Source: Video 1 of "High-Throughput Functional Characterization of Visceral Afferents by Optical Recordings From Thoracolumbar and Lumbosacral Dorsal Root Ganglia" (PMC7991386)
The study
The authors build a low-cost fluorescence microscope and analysis software to record calcium signals from sensory neurons in whole mouse dorsal root ganglia (DRGs), kept ex vivo with the nerves and the distal colon and rectum attached. The colorectum is stimulated by pressure distension or by fluid flow along its lining.

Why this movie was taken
It illustrates the image alignment step. VGLUT2-Cre mice express the calcium sensor GCaMP6f in glutamatergic sensory neurons (grey scale, brighter when calcium rises). Left panel: raw captured images of one DRG; right panel: the same frames after software registration to the first frame, allowing shift and rotation. Frame numbers are printed above. The system records at 50 frames per second; the movie's own timing is not stated and many frames are repeated. No scale bar; DRG neurons are about 10–40 µm across. Which DRG and which stimulus are not stated.

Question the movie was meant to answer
Does the ganglion change position during the recording, when and in which direction, and how do the raw and registered panels compare?

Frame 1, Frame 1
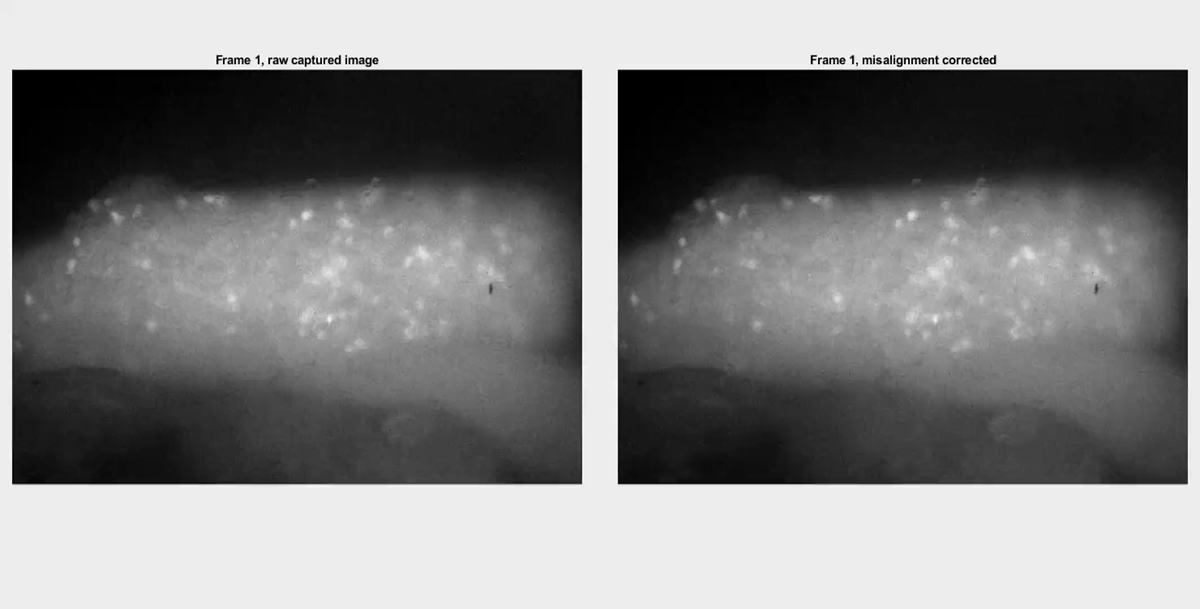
The ganglion holds the cell bodies of sensory neurons that link the body's tissues, including in this preparation the distal colon and rectum, to the spinal cord. Each is pseudounipolar: one axon branch runs to the periphery and the other toward the cord. When distension or flow excites a colorectal ending, spikes travel along the axon and can invade the soma, where voltage-gated channels admit calcium and GCaMP6f brightens. Only neurons with a VGLUT2-Cre history carry the sensor, but in mouse DRG that is most of them.

Here dozens of somata stand out singly and in clusters, mainly through the ganglion's middle and along its edge. The diffuse glow between them probably comes from dimmer and deeper labelled neurons and axons, blurred by widefield imaging. One frame cannot tell a firing neuron from one with high sensor expression or raised resting calcium, so brightness here is only a baseline.

The ganglion is soft and still tethered by its nerves to a gut that can be stretched or contract, so it may be tugged. A shift of even part of a soma's width would move cells off their measurement regions and mimic calcium changes. The panels match because this frame is the registration reference; no displacement is yet measurable.

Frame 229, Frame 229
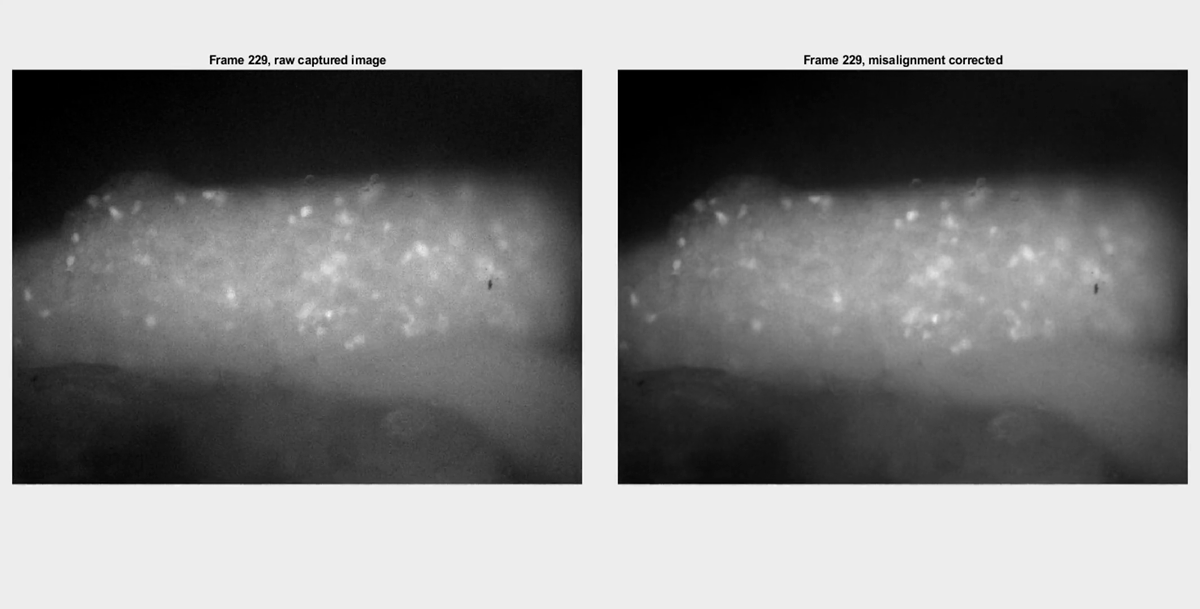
The ganglion has been pushed slightly toward its free edge, nearly as a rigid body, and one neuron has responded soon afterwards. The somata hold still until about frame 85, step by roughly a seventh of a soma width within some 10 frames, then creep on to about a third of a width, with a much smaller lengthwise slide. Spacing between neurons is preserved, so stretching or visible rotation contributes little, and the same somata stay at their starting positions in the registered panel.

A sudden step followed by slow creep fits a load applied quickly to elastic nerves and connective tissue. The dimmer adjoining tissue moves too, so flow in the bath or a stage shift would look the same.

A small soma near the ganglion's tapered end begins to brighten about 0.3–0.4 s after the step (at 50 frames per second) and reaches a peak nearly a fifth above its earlier brightness about 2 s after the step. Its neighbours do not change, and the rise also appears in the registered panel, so displacement cannot explain it. It is most likely a calcium rise from a burst of spikes. Whether the load evoked that burst or merely preceded it cannot be told from one event.

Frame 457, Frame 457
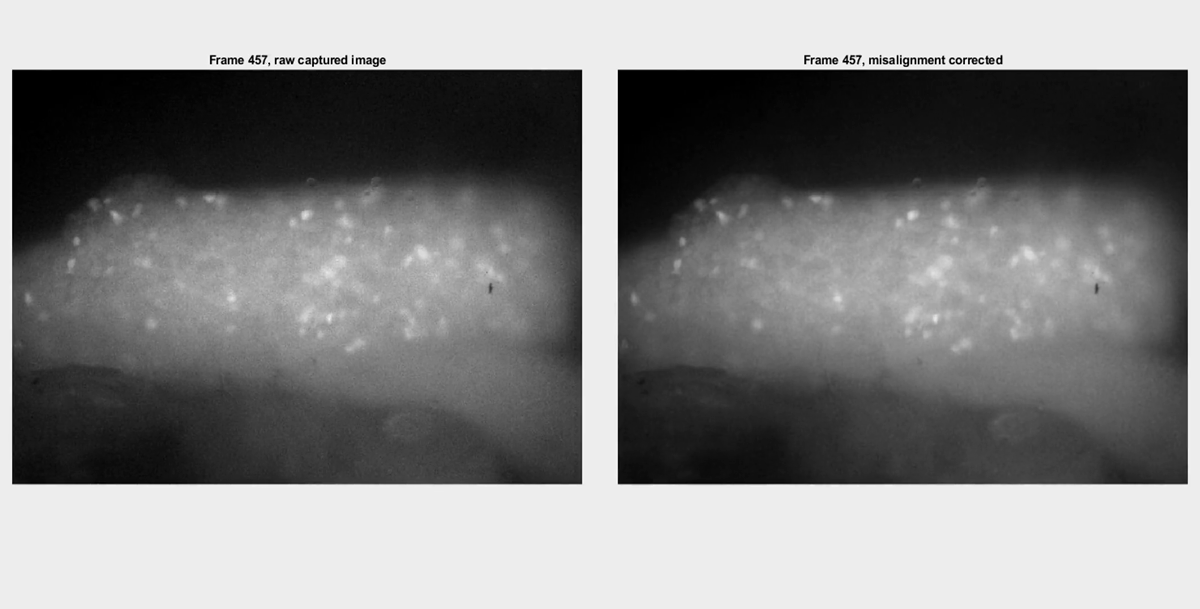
The load on the ganglion has been released, and the tissue is almost back where it began. Its somata first ease away from the free edge by about a seventh of a soma width over some 3 s (at 50 frames per second). They then snap back by another seventh within about 0.2 s, around frame 380, and hold still; the slight lengthwise slide reverses too. The spacing between neurons is preserved and the panels again match closely.

The abrupt onset and abrupt end, nearly 6 s apart, argue against one-way settling or steady drift and suggest a load switched on and off. A timed colorectal distension would do this, as would a change in bath flow.

The tapered-end soma that brightened earlier fades over the whole interval, as calcium is cleared and the sensor releases it. A second soma, near the blunt end beside a bright pair, brightens modestly, by about 6%, while the load is on. It returns to baseline within about 0.4 s of the snap back. So small a movement hardly alters its neighbours, so this is probably weak firing tied to the load, though one cycle is thin evidence.

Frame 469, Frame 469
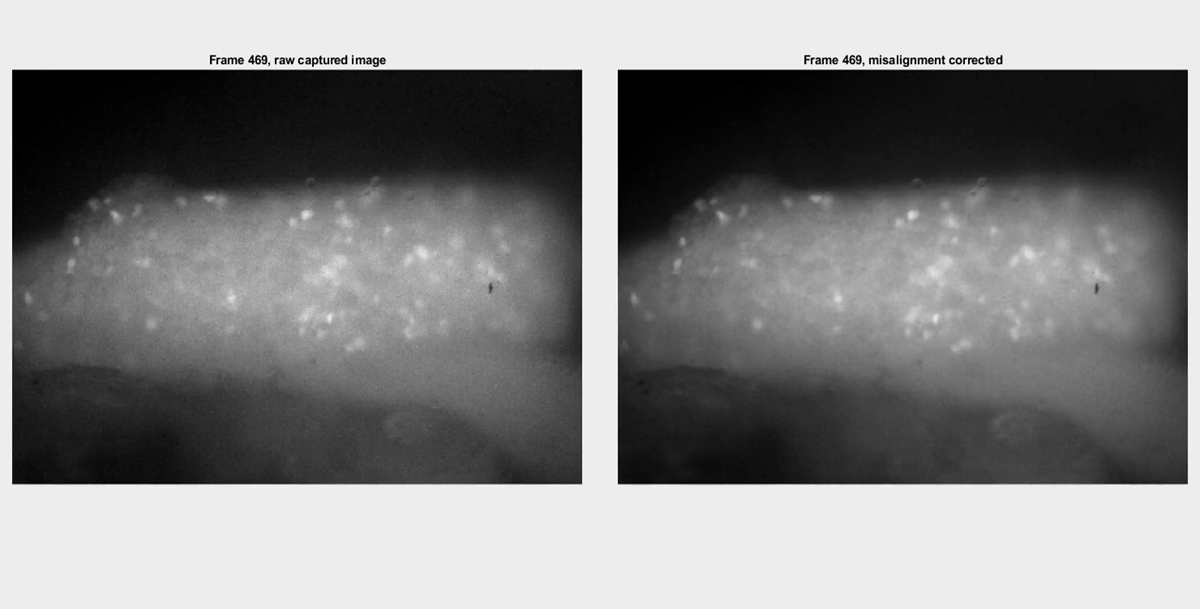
The ganglion is now at rest. Its somata, free edge and adjoining tissue hold the positions they had at the end of the return, with no visible overshoot, renewed drift or rotation, and the raw and registered neurons still match closely. The recoil has therefore settled, at least briefly, and whatever displaced the tissue is no longer moving it noticeably. This fits either a released pull or a bath or stage disturbance that has ended, so it does not separate them.

No soma brightens beyond frame-to-frame noise. If the printed numbers count camera frames at 50 per second, this interval lasts only about a quarter of a second. In other neurons GCaMP6f can rise within that time after a burst of spikes, but takes longer to decay fully. The neurons therefore show no detectable new calcium response here, although isolated spikes or colorectal afferents outside the focal plane could go unseen.

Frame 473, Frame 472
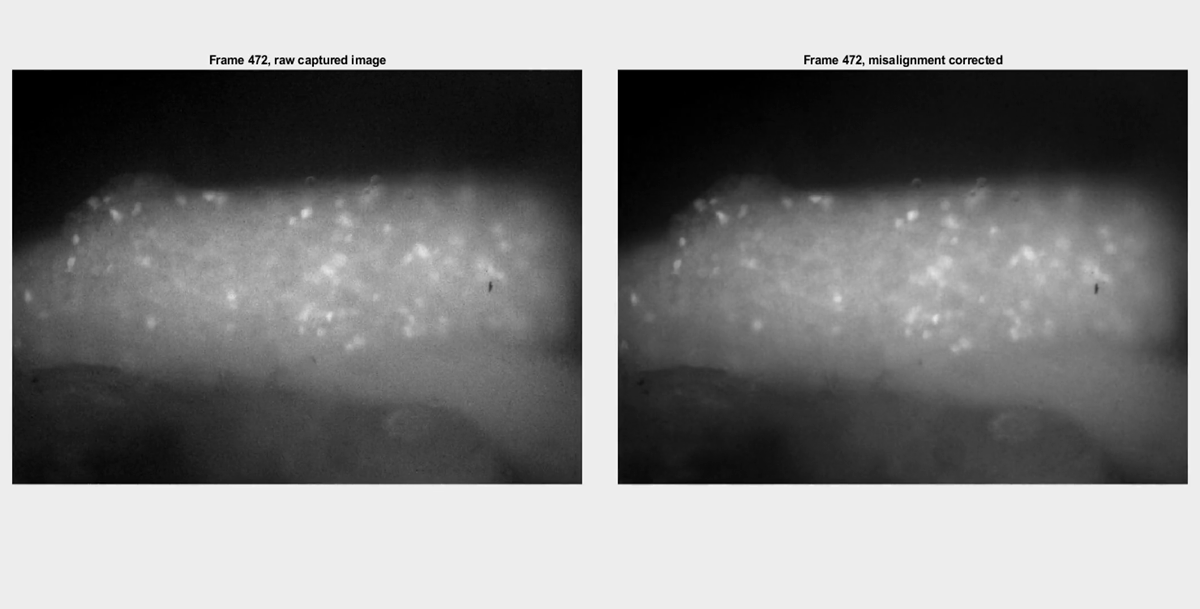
The ganglion is on the move again. Its somata, free edge and adjoining tissue have shifted together toward the free edge by a little over a tenth of a soma width. Lengthwise movement and rotation are barely evident, and the registered somata stay in place, which supports a small rigid shift. The rest seen in the last note was therefore brief.

If the printed numbers are camera frames at 50 per second, this took about 60 ms, about as abrupt as the step that opened the first displacement and in the same direction. Gut smooth muscle usually contracts over seconds, so a twitch of the colorectum is a less natural explanation than a suddenly imposed load, such as distension pulling through the nerves, or a bath or stage disturbance. The frames cannot separate these. No soma shows a GCaMP6f rise beyond noise, but 60 ms is too short to judge a response.

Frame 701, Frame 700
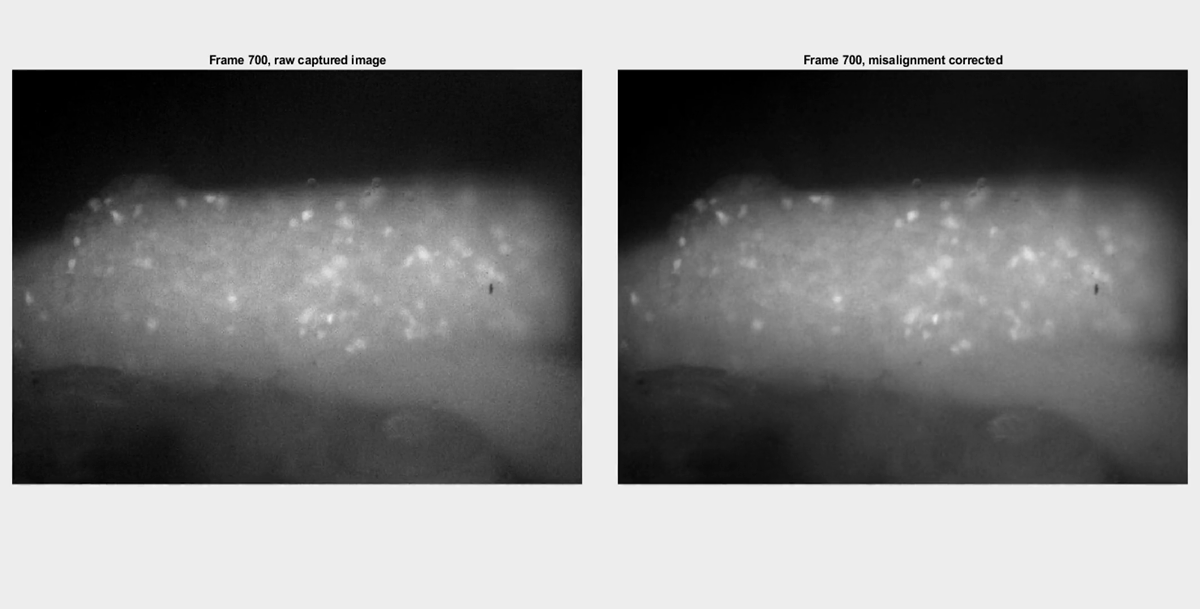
A neuron near the ganglion's blunt end is now responding strongly, and its response outlasts most of the movement. This is the soma beside the bright pair that brightened weakly during the first displacement. It starts to rise about 0.4 s after the step and climbs throughout the interval to about 16% above its earlier brightness. A dimmer soma toward the tapered end also rises, by about 6%, within the first second and stays up.

The ganglion overshoots to about a third of a soma width at the start and settles near a fifth. It then holds until about frame 565 and slides back over nearly 3 s (at 50 frames per second) almost to reference. Raw and registered somata again nearly coincide, without stretching or clear rotation.

Because the blunt-end soma stays bright while the tissue comes back and its neighbours stay unchanged, displacement or focus cannot account for it; calcium is rising in that cell. A sustained rise while a load is presumably still on is what a slowly adapting, distension-sensitive afferent should do. The stimulus is not shown, so that identity is a guess. The slow slide may be tissue yielding under a steady load, not the load ending.

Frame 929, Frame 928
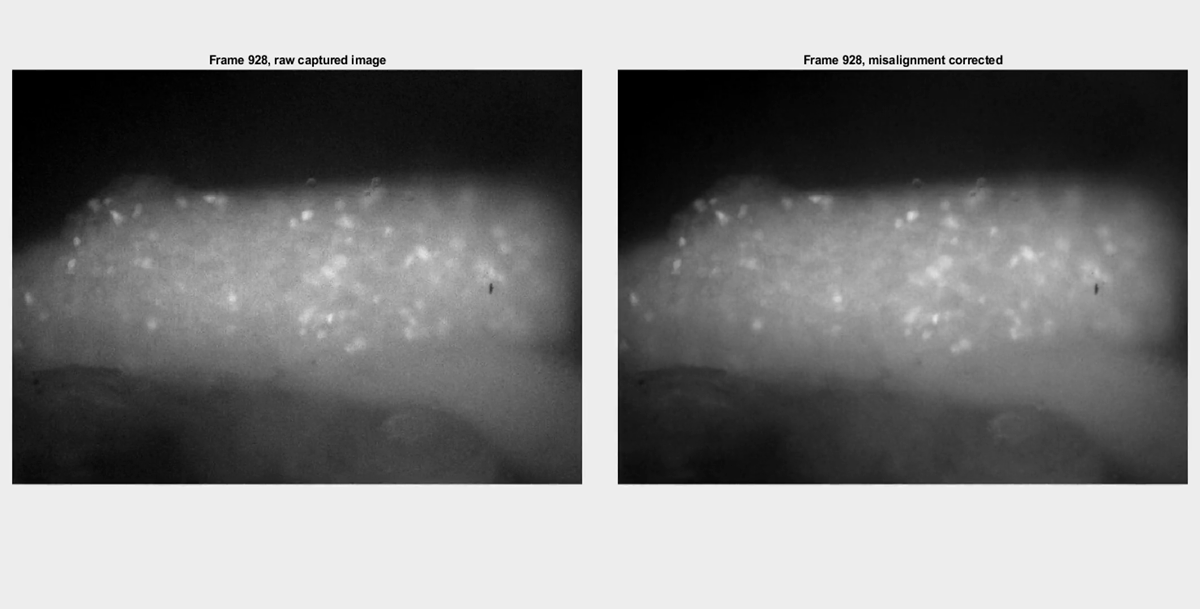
The responding neurons switch off, and a small jolt marks the moment. The blunt-end soma peaks around frame 760, nearly a fifth above its resting brightness. From about frame 770 it falls, reaching baseline in just over a second (at 50 frames per second); the dimmer responder toward the tapered end fades over the same period. Such a fall is expected when firing stops and calcium is cleared.

At about frame 766–775 the ganglion shifts abruptly away from the free edge by about a tenth of a soma width. It then wanders by less than a further tenth and ends almost at reference, with raw and registered somata nearly coincident. The second load therefore probably ended at this jolt, about 6 s after it began at frame 470. The first lasted nearly as long.

Two loads of matching length, each accompanied by brightening of the same soma that ends with the load, fit a programmed stimulus exciting a colorectal afferent. In this preparation's earlier version, distension was given as timed 5 s pressure steps from computer-controlled valves (PMC6513768). Most other in-focus neurons stay unchanged, as expected if few cells in a ganglion supply the gut.

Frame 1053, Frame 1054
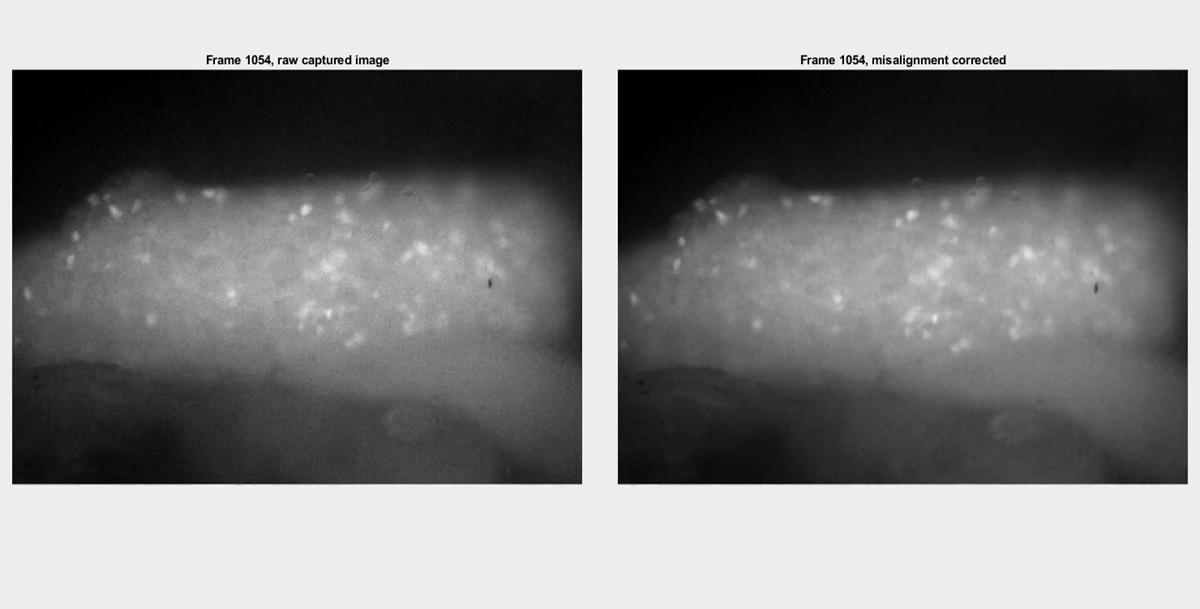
The ganglion has been displaced a third time, again toward its free edge. From nearly at reference it first creeps by about a quarter of a soma width, over some 2 s at 50 frames per second. It then pauses, and in the last three or so frames (about 60 ms) jumps by a further fifth. Any lengthwise shift is small, and the preserved spacing between neurons argues against stretching or rotation. Registration holds the same somata close to their reference positions.

The slow creep and the sudden jump probably have different causes. Slow drift of the tissue, bath or stage would fit the first. A newly applied load would fit the second, which is as abrupt as the steps that opened the first two displacements.

The blunt-end soma that responded to both earlier loads stays at baseline during the creep, so slow movement alone does not make it brighten. The jump is too recent for a response to show.

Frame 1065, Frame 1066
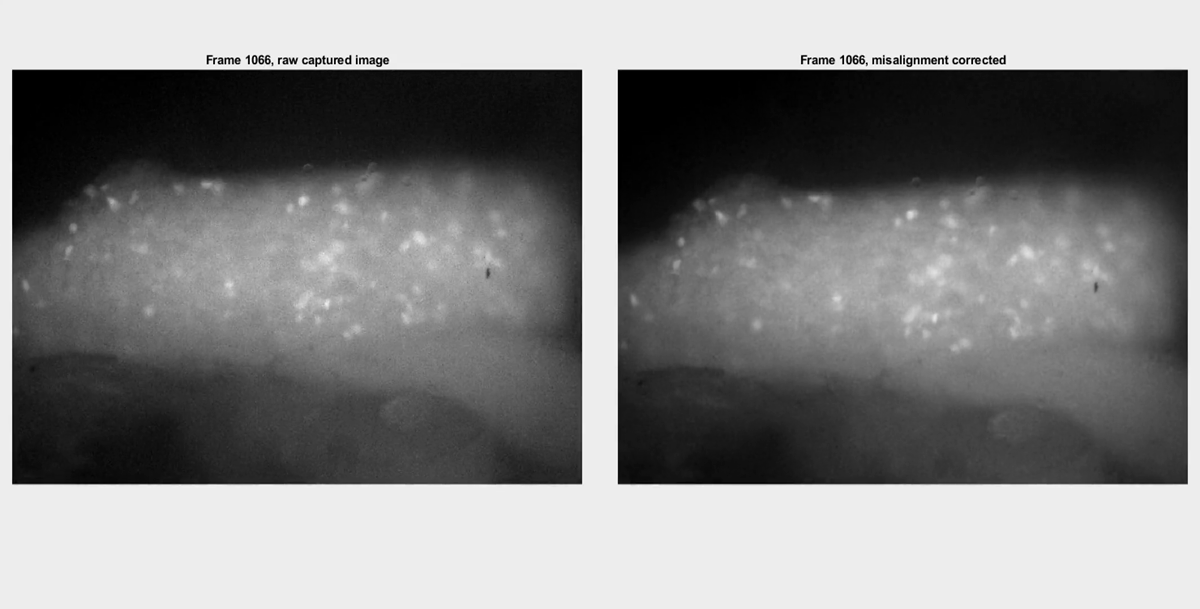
The third displacement is still building and is now the largest so far. The ganglion's somata, edge and adjoining tissue travel together by a further four-fifths or so of a soma width toward the free edge, with a smaller slide toward the tapered end. That puts them about one and a third soma widths from their reference positions. The movement is fastest in the first few frames and has already slowed by about two-fifths. Spacing and sharpness are largely preserved, so the shift looks mainly in-plane, but the blunt end travels slightly farther than the tapered end, a rotation of about a fifth of a degree.

At 50 frames per second this took only about 0.24 s. Gut smooth muscle usually shortens more slowly, so an abrupt pull through the nerves, perhaps from imposed distension, or a bath or stage disturbance seems likelier than spontaneous contraction.

No soma shows a distinct GCaMP6f rise, but the blunt-end responder began brightening about 0.4 s after the second load, so it may be too early. Uncorrected, a fixed region could now miss its neuron or sample a neighbour, creating false calcium changes.

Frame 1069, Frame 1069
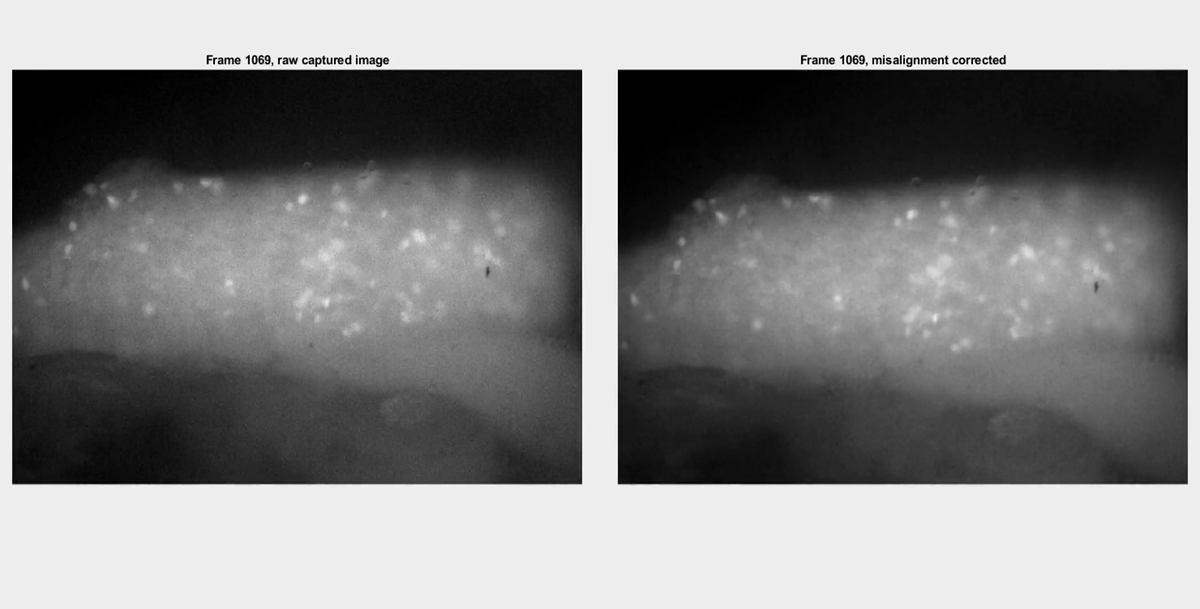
The third pull is still carrying the ganglion toward its free edge, but it is losing speed. Its somata, edge and adjoining tissue move together by a further sixth or so of a soma width, with only a trace of lengthwise slide, and now lie about one and a half widths from reference. At 50 frames per second this took about 60 ms. The rate is about a quarter below the previous interval's mean and barely more than half its early peak. The force is therefore still acting, and resistance from stretched nerves and connective tissue is probably catching up with it; elastic recoil has not begun.

The spacing between neurons is preserved, so the motion remains essentially rigid. Registered somata stay in place apart from a lag of about a seventh of a width at the blunt end. None shows a GCaMP6f rise beyond noise, but 60 ms may be too short for a new response to become obvious.

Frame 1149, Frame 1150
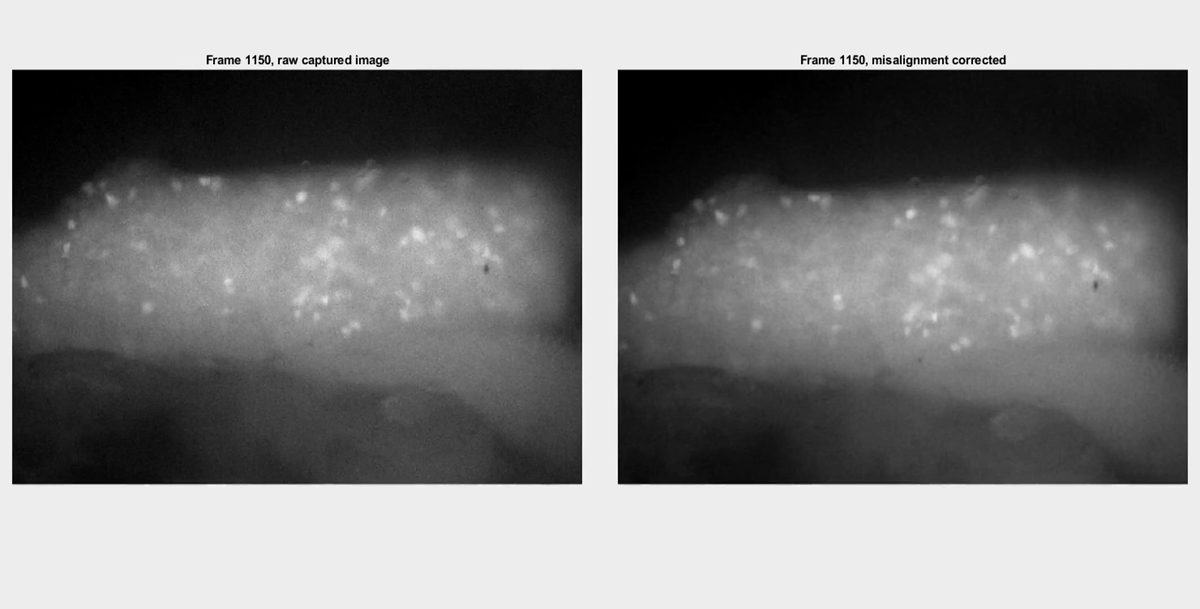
The third pull peaks, and the two neurons that responded to the second load respond again. The ganglion moves a further half soma width toward the free edge, mostly in the first dozen or so frames. It holds about two soma widths from reference for just over a second (at 50 frames per second), then slides back by about a third of a width in only the last three frames. Slowing into a hold suggests that the pull came into balance with nerves and connective tissue; the sudden reversal suggests the load was removed at about frame 1148, some 2 s after it began.

The blunt-end soma beside the bright pair starts to brighten about 0.7 s after the pull began and is still rising when it ends, about 16% above baseline. The dimmer soma toward the tapered end also rises.

The ganglion turns by about half a degree, and the blunt end also shifts in depth: a surface particle there blurs while some deeper somata sharpen. Those cells brighten in step with the displacement, so their change is probably focus, not calcium. Registration leaves blunt-end somata about a quarter of a width off.

